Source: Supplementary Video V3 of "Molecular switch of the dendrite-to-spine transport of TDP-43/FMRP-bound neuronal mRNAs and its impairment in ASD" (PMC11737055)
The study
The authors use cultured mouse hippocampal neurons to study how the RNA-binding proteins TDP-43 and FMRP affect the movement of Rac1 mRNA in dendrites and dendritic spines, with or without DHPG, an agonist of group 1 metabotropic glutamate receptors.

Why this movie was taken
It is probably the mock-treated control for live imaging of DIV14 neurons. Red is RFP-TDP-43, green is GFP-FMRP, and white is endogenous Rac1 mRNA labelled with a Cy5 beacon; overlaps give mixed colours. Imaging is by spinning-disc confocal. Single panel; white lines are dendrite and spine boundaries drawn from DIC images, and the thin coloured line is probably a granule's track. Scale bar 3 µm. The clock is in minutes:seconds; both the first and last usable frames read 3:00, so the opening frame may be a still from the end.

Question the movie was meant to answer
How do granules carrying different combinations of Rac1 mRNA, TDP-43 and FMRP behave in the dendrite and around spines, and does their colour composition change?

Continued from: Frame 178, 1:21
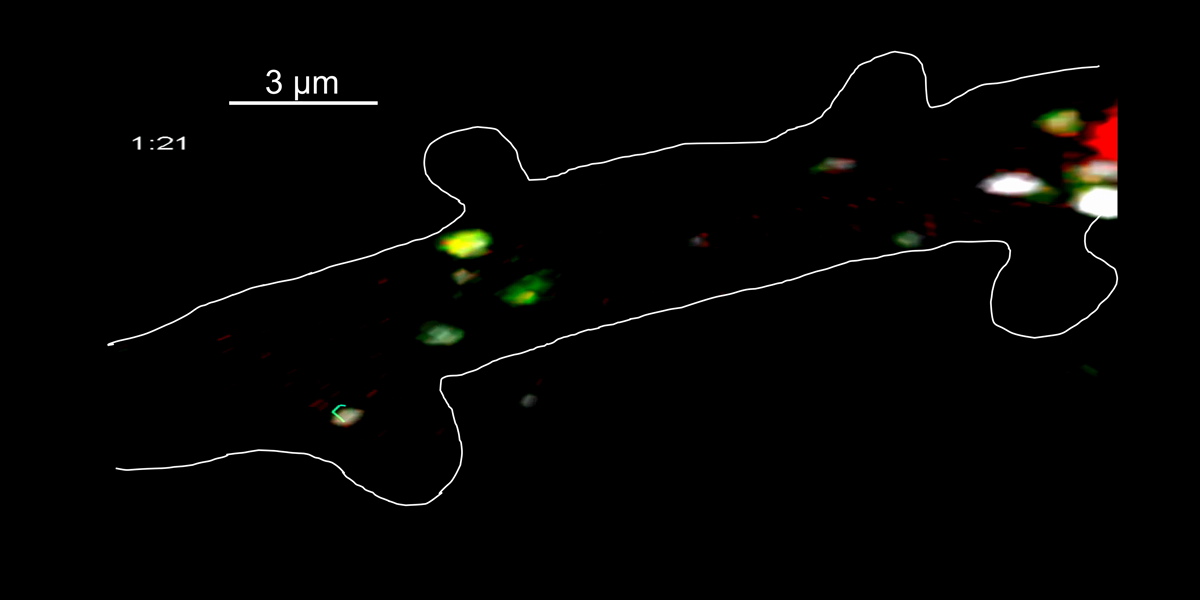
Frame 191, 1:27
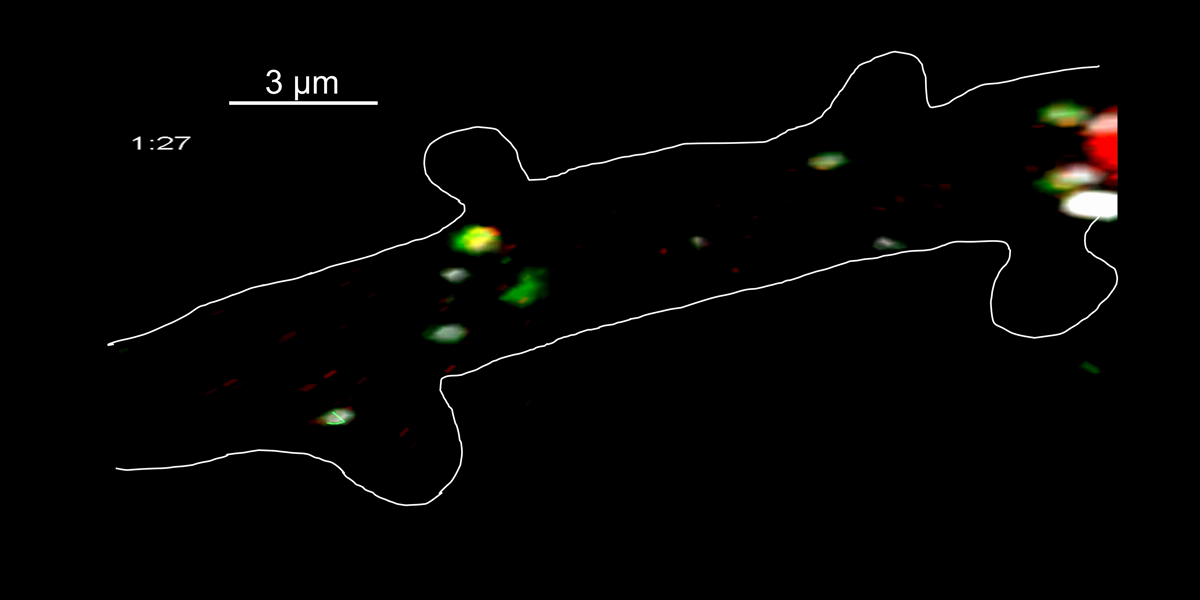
The dendrite's newly released Rac1-rich granule appears to be pulled straight back. The likeliest match covers about 1.6 µm in 3 s, touches the TDP-43/FMRP-containing mixed granule at the upper side of the mass, then slides into overlap with the mass by 1:27. At roughly 0.55 µm/s, this reversal fits motor transport, though exchange with a granule hidden beyond the field edge could mimic it. The touched granule keeps mainly FMRP and TDP-43 signal afterwards, so contact brought no clear mRNA transfer.

FMRP signal that trailed the released granule stays behind beside a second mixed granule, a Rac1-containing one between the mass and the large Rac1-rich body, supporting an overtaken neighbour rather than a swinging attachment. The right upper spine's granule has stalled at the base, while a small FMRP/Rac1 granule moves about 0.4 µm away from the right lower spine, mostly after 1:24.

The FMRP-only granule largely loses its TDP-43-containing spot, so any docking was brief. The tracked granule shifts about 0.1 µm; its weaker TDP-43 signal is within its usual flicker.

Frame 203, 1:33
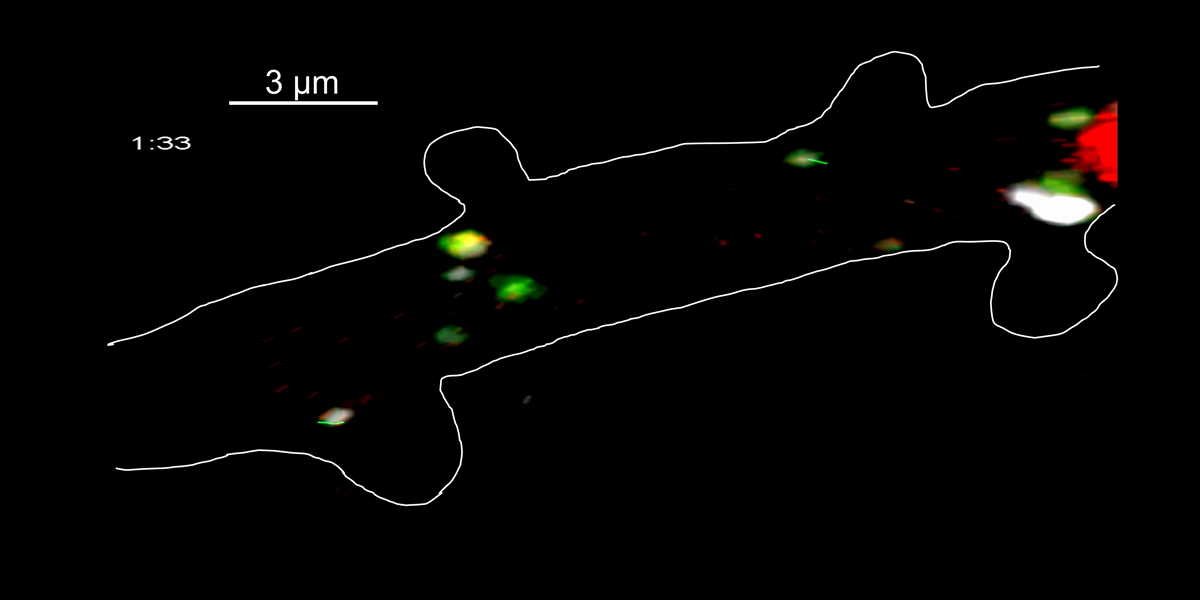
The dendrite's Rac1-rich granules regroup beside the right lower spine. Rac1 signal disappears from the TDP-43 mass by 1:30, just as a bright Rac1 body appears over the lower mixed granule, so the retracted granule may have come back out, covering about 1.4 µm in 3 s. That lower granule already carried Rac1 signal within 0.25 µm of the spot at 1:27, however, so brightening in place, with the other granule leaving past the field edge, is also possible. By 1:33 Rac1 signal leaves an FMRP-rich body behind and instead abuts the large granule, which has itself backed up about 0.5 µm at the spine's mouth. Their outlines remain two-lobed, favouring close packing over fusion.

A small FMRP/Rac1 granule beyond this spine stays put but gains TDP-43 signal by 1:30 and loses Rac1 signal by 1:33. Opposite changes are hard to explain by focus alone and could be partner exchange, but the signals are weak. Its counterpart near the left lower spine loses Rac1 signal while keeping FMRP, though this one has flickered before.

The granule at the right upper spine, now also tracked, leaves the base by about 0.4 µm, mostly after 1:30.

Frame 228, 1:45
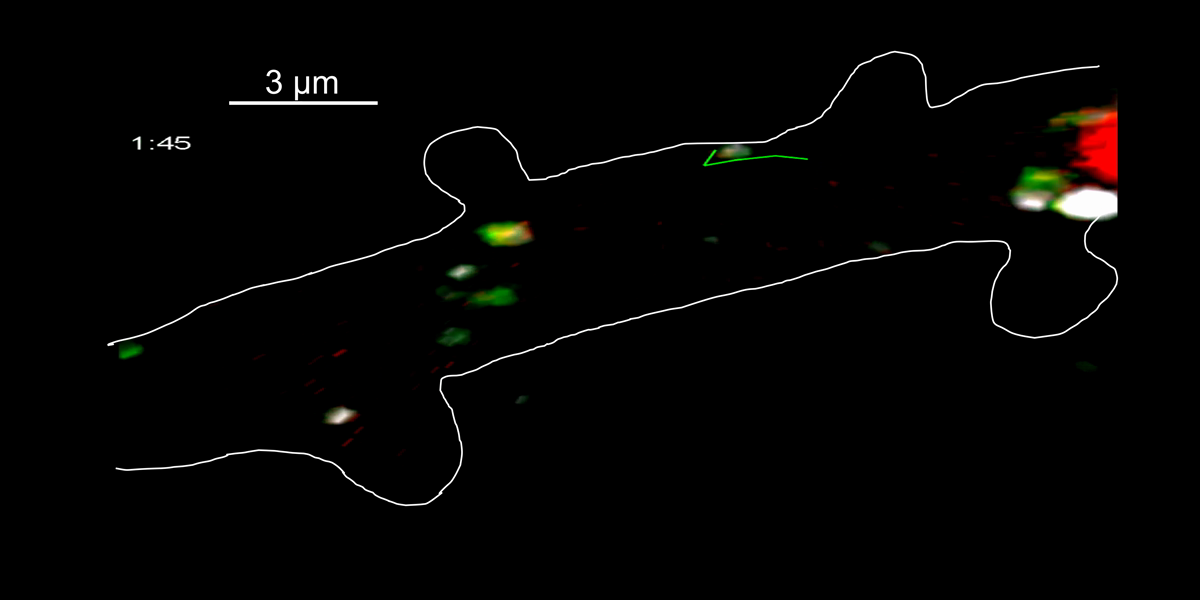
The dendrite's tracked granule makes a sustained run from the right upper spine along the shaft, about 1.5 µm in 12 s. It is fastest from 1:36 to 1:39 (roughly 0.25 µm/s), then slows, consistent with motor engagement followed by stalling. TDP-43 and Rac1 signals become more visible as FMRP dominance fades, but the granule is too dim to show recruitment.

The TDP-43/FMRP granule at the left upper spine crosses beneath that spine's mouth, shifting about 0.8 µm steadily along the shaft without entering, while the FMRP-only granule moves 0.4 µm the opposite way. This is not drift, and any anchoring I inferred was temporary.

Beside the TDP-43 mass, the Rac1-rich pair partly separates, rejoins, then parts clearly by 1:45 as the larger body advances at least 0.5 µm, supporting close packing over fusion. The small granule beyond that spine regains Rac1 and loses TDP-43 signal by 1:36, so my partner-exchange reading is unlikely. A FMRP-rich granule enters at the far end by 1:42.

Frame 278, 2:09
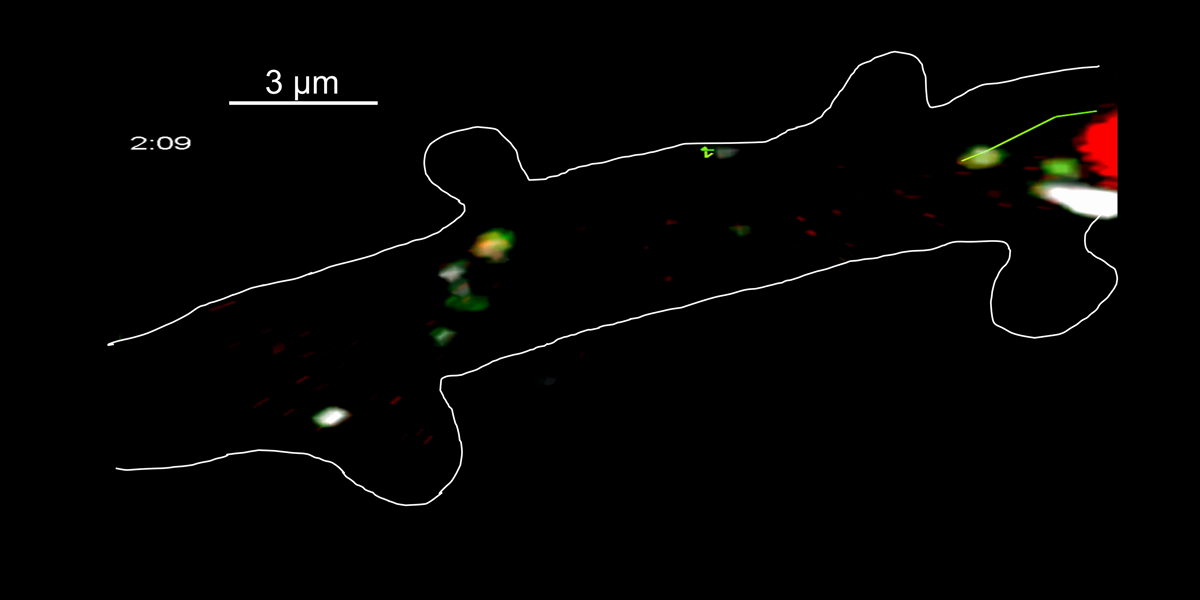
The dendrite releases a mixed granule from the upper side of the TDP-43 mass. It stays at the mass until 2:00, its FMRP and TDP-43 signals varying in strength, emerges by 2:03, then travels about 1.7 µm in 6 s (nearly 0.3 µm/s, with most of it in the first 3 s) to about 1 µm short of the right upper spine. This run favours motor transport. Clear of the mass, it carries all three signals, so its TDP-43 is not just overlap; whether it was acquired there is unknown.

The smaller Rac1-rich body stays separate until 2:06, closing on its partner, then forms one elongated profile with it by 2:09. The boundary has vanished, so fusion is possible, but saturation could hide it.

The granule that ran along the shaft has stalled, jittering within 0.4 µm. Below it, two small granules move oppositely: one creeps about 1 µm away from the right lower spine and is then lost after 1:57 except for a likely reappearance nearby at 2:06, so it is flickering rather than gone; the other steps 0.5 µm and stops. The FMRP-rich arrival at the far end is gone by 1:48, either transported away or out of focus.

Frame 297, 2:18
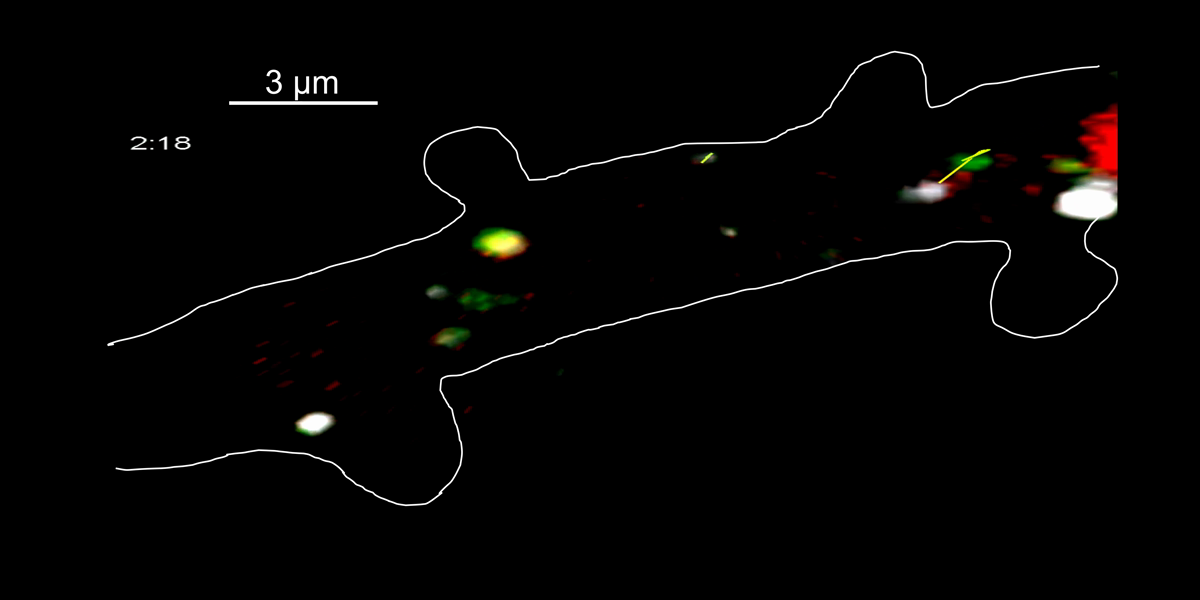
The dendrite's released mixed granule pauses just short of the right upper spine, then runs again along the shaft beneath it. It shifts back about 0.2 µm by 2:12 and returns by 2:15; by 2:18 its Rac1 signal is roughly 1.3 µm ahead, over 0.4 µm/s, which favours motor transport. Its TDP-43 and FMRP signals now trail in a line, FMRP about 1 µm behind Rac1. The mRNA could be leaving its proteins, but a fast granule imaged with FMRP first and Rac1 last would look the same; only whether the signals rejoin can decide.

The first tracked granule, near the left lower spine, changes most in signal. Between 2:12 and 2:15 its Rac1 signal roughly doubles and saturates, holding through 2:18, as it creeps about 0.35 µm away from the spine's mouth. TDP-43- and FMRP-specific signals do not rise in step, so Rac1 mRNA recruitment is possible, but its outline also grows, so refocusing or beacon brightening fits too.

At the right lower spine, the large Rac1-rich body rounds up by 2:12 and keeps a fainter Rac1 lobe beside it, so the vanished boundary at 2:09 more likely reflected close packing than fusion. The FMRP-only granule spreads along the shaft by 2:12 and stays ragged, consistent with a loose cluster.

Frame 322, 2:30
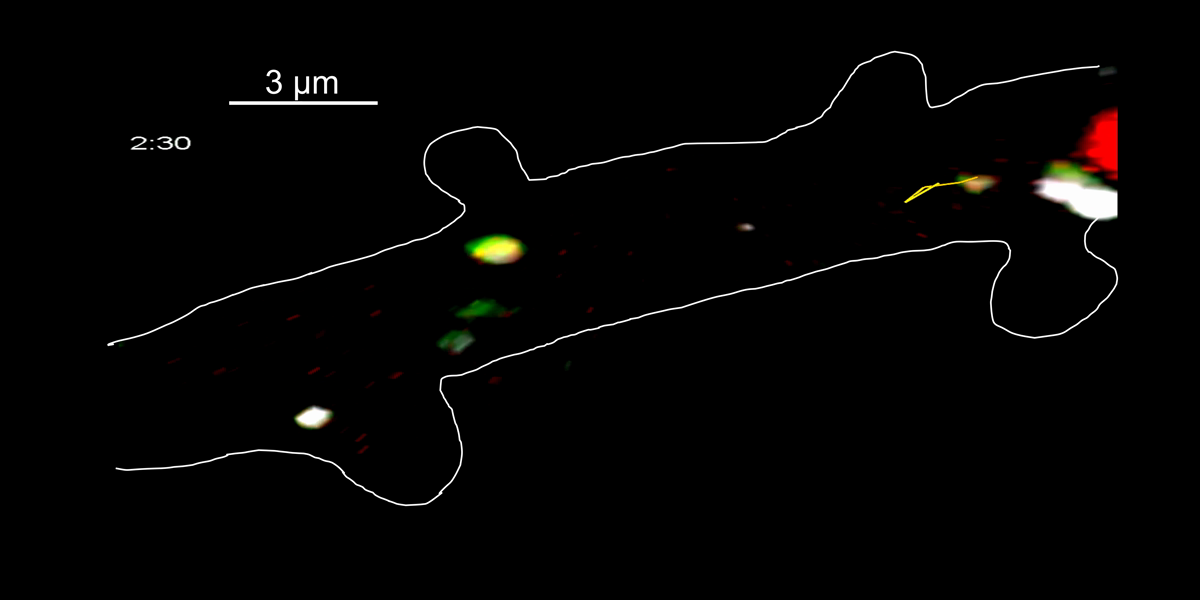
The dendrite's released mixed granule is one assembly, not an mRNA leaving its proteins: FMRP and TDP-43 rejoin Rac1 at its leading position by 2:21. It then reverses toward the TDP-43 mass, covering about 1.4 µm in 9 s, fastest at first (roughly 0.25 µm/s) and slow by 2:30. FMRP now trails on the opposite side, as expected when channels are exposed in sequence. A reversal along the shaft again fits microtubule motors trading dominance. FMRP signal falls more than Rac1 or TDP-43 as the granule dims, so FMRP loss is possible but unproven.

At the right lower spine, a bright Rac1 lobe emerges beside the large body by 2:30, further supporting close packing over fusion.

The tracked mid-shaft granule disappears after 2:24. Another small granule is absent at 2:24 and 2:27, and a likely match returns about 0.35 µm away, so disappearance alone need not mean disassembly. The left-hand granules shift little.

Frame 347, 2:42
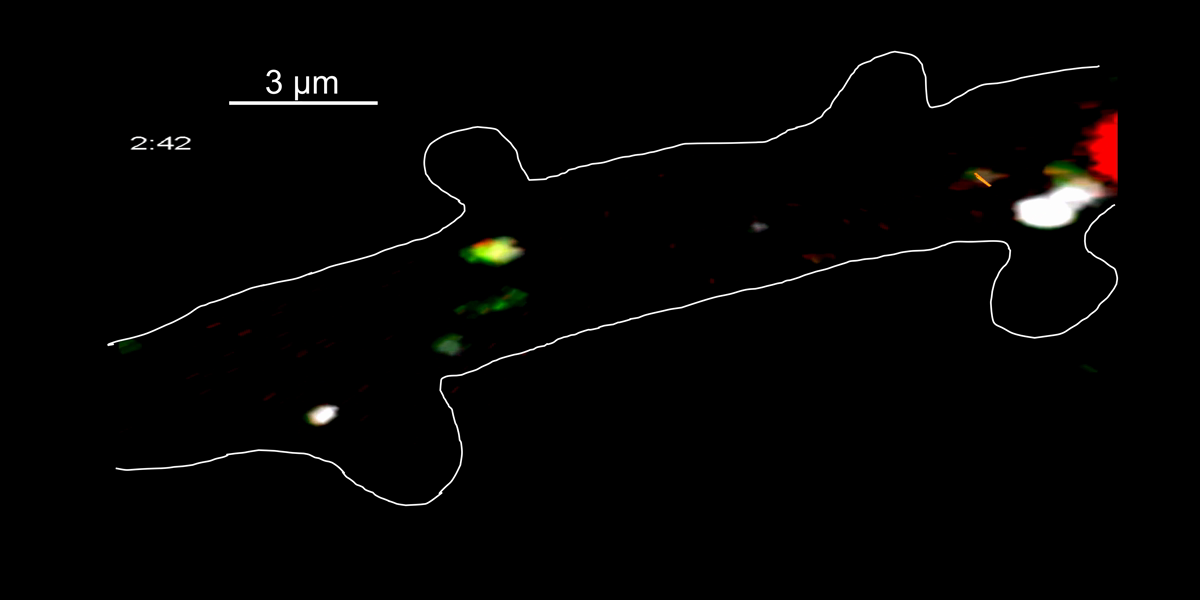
The dendrite's large Rac1-rich body slides past its smaller partner without lasting fusion. At 2:30 the smaller lobe lies ahead of it, away from the field edge. The two form one rounded profile through 2:33–2:36, and by 2:42 the big body leads with a smaller lobe trailing, having advanced about 1 µm along the right lower spine's mouth. At roughly 0.1 µm/s, this fits slow motor transport or two loosely attached granules rotating about each other. The compact stage hides which lobe is which, so brief fusion and resplitting remains possible. Neither enters the spine, and the FMRP-rich material stays behind beside the TDP-43 mass, so it is not towed along.

The released mixed granule has stalled, jittering within about 0.2 µm. Its FMRP signal rebounds at 2:33, so the FMRP loss I considered at 2:30 is not supported; the later dimming affects its signals together.

The FMRP-only granule draws out to about 1.4 µm and looks fragmented, again like a loose cluster. The TDP-43/FMRP granule holds position; its TDP-43 signal wanders slightly against FMRP but lies mostly toward the same side, so the movie does not show tumbling here.

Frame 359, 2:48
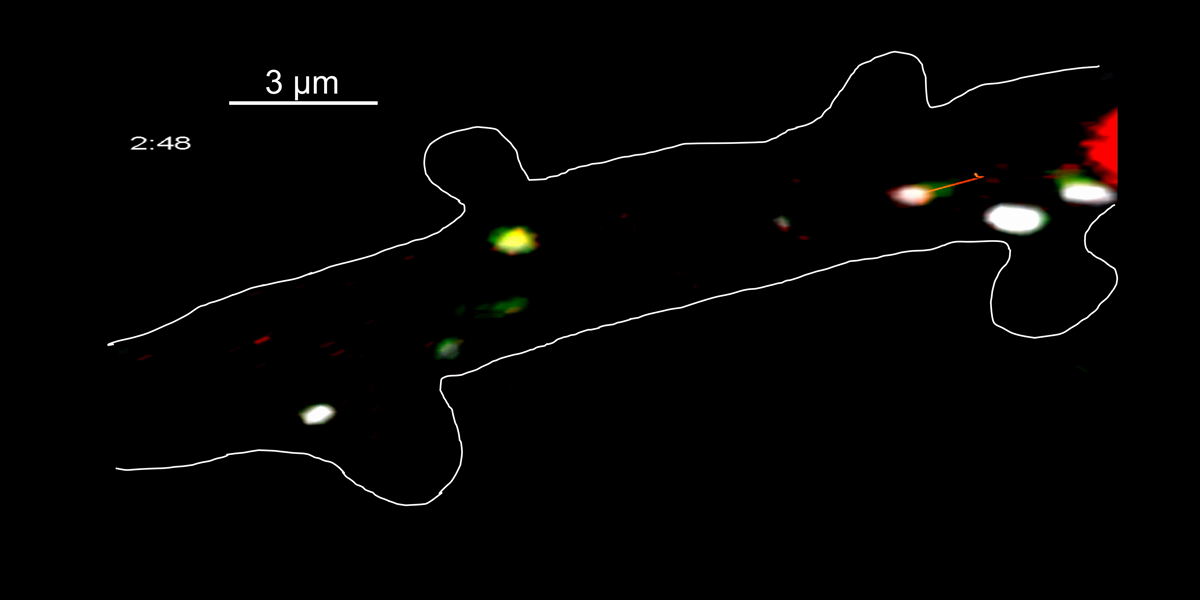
The dendrite sends its mixed granule on another run away from the TDP-43 mass, retracing the shaft below the right upper spine. It shifts only about 0.25 µm by 2:45, then covers roughly 1.1 µm in the next 3 s (nearly 0.4 µm/s), again favouring microtubule motors. FMRP signal trails once more, as expected from sequential channel exposure. Rac1 and TDP-43 signals brighten together, which suggests a return to focus more than fresh recruitment.

The large Rac1-rich body continues at about 0.1 µm/s along the right lower spine's mouth. Its smaller partner stays against the FMRP-rich material and shifts slightly the other way, opening a clear gap. This weakens the rotating-pair idea I raised at 2:42 and favours independent transport.

A faint mid-shaft granule creeps about 0.4 µm opposite to both runs, so drift cannot explain them. The left upper spine's TDP-43/FMRP granule shifts about 0.5 µm and becomes compact, its two proteins again overlapping; its earlier separation was probably reversible rearrangement or tumbling.

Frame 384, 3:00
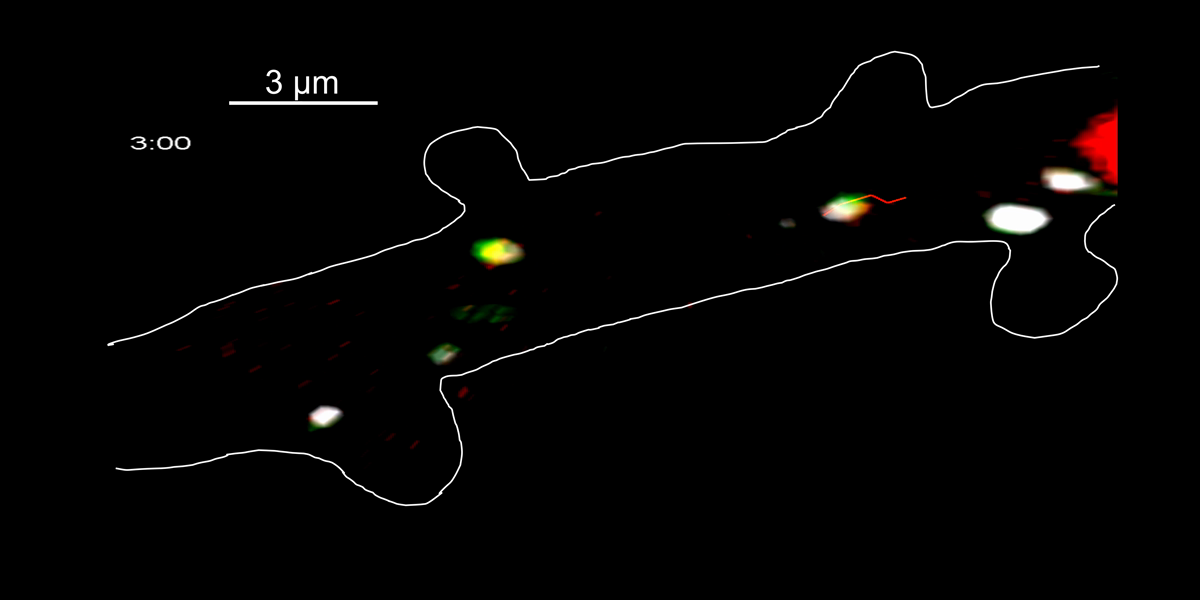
The dendrite keeps its mixed granule moving away from the TDP-43 mass, but as a slower, stepwise run: about 1.4 µm in 12 s, fastest from 2:54 to 2:57 (roughly 0.2 µm/s). FMRP and TDP-43 repeatedly catch up with Rac1 and fall out of register again, so all three remain in one assembly and no partner exchange is shown. The short zigzag line drawn behind it covers only its latest positions in this longer excursion.

The large Rac1-rich body stalls at the right lower spine's mouth. Its smaller partner jitters, then jumps about 0.45 µm after 2:57, inward from the field edge and up to the lower margin of the TDP-43 mass, covering a TDP-43/FMRP spot; docking or overlap would look alike. The left upper spine's TDP-43/FMRP granule drifts back about 0.35 µm along the shaft but stays beneath that spine's mouth. The granule near the left lower spine keeps its strong Rac1 signal. No bright granule occupies a spine head at the end, so Rac1 mRNA delivery into spines is not shown here.

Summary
This dendrite keeps Rac1 mRNA, TDP-43 and FMRP in granules of differing composition. Most wander locally, while a few make brief, reversible runs. From other work, kinesin and dynein carry such granules in runs broken by rests [PMC5783941], and their proteins often restrain translation; neither was tested here.

At the right lower spine, a large Rac1-rich granule shuttled across the mouth, reversing between 0:06 and 1:15. More bright Rac1 material came in at the field edge from 1:09; a Rac1-rich granule emerged from that cluster by 1:21, apparently retracted by 1:27 and may have regrouped by 1:33. The two Rac1-rich bodies later packed together and separated (2:09–2:48), favouring contact over lasting fusion.

A mixed granule left the mass at 2:03, ran, reversed after 2:21, and ran again from 2:45 to 3:00, at up to about 0.4–0.5 µm/s. The TDP-43/FMRP granule stayed by the left upper spine throughout, moving about 0.8 µm beneath its mouth after 1:33. The FMRP-only granule became ragged and faint. Granules reached spine bases, but no bright signal entered any head at any time point.

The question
The movie answers this partly. Movement is clearest: granules with all three signals (2:03–3:00) and Rac1-rich granules (1:18–1:33) make fast runs and pauses, while the TDP-43/FMRP and FMRP-only granules mostly linger. With so few granules, composition cannot be shown to set mobility. They pass spines without entry; in a companion movie of the same study a bright Rac1-rich granule enters a spine head near 1:06 and stays, so such entry would have been visible.

Composition change is not established. Most swings reverse, and separated signals rejoin (2:18–2:21), fitting sequential exposure, overlap or focus change. Away from the mass, FMRP-specific signal falls by about 70% while TDP-43-specific signal falls far less, so a general loss of FMRP signal, perhaps bleaching, can mimic FMRP leaving granules. The best candidate is the granule near the left lower spine, whose Rac1 signal doubled at 2:12–2:15 and stayed high. The opening 3:00 still is laid out slightly differently, clock included, so its 0.2 µm offset is not granule motion. Digits and granules look stretched lengthwise about twofold, so distances across the shaft are probably underestimated.

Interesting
1. The granule beside the left lower spine doubled its Rac1 signal within 3 s (2:12–2:15) and held most of it to 3:00, without matching rises in TDP-43 or FMRP. It could be recruiting mRNA near a spine. But it was nearly as bright at 0:00, almost lost Rac1 signal by 0:24 and recovered by 1:03, so refocusing or beacon fluctuation remains likely. Confidence is low. Simultaneous-channel z-stacks with a control beacon, and unsaturated intensities, would test this.

2. Rac1-rich and mixed granules gathered beside the TDP-43 mass and left again (1:21–1:33, 2:03), so it could be a transient docking site. The mixed granule that met it at 0:33 and separated after 0:51 kept roughly its earlier TDP-43 share, arguing against large transfer. The visits are fairly certain, docking less so, and RFP overexpression might create the mass. Imaging endogenous TDP-43 over a wider field, with FRAP, would test whether it exchanges material and occurs naturally.

3. Rac1-rich granules touched for many seconds and parted (1:33–1:45, 2:09–2:48), suggesting a surface barrier or cytoskeletal tethers that prevent fusion. Confidence is moderate for separation, low for mechanism. Super-resolution imaging with two differently coloured Rac1 beacon populations would detect mixing, and acute microtubule disruption would test tethering.

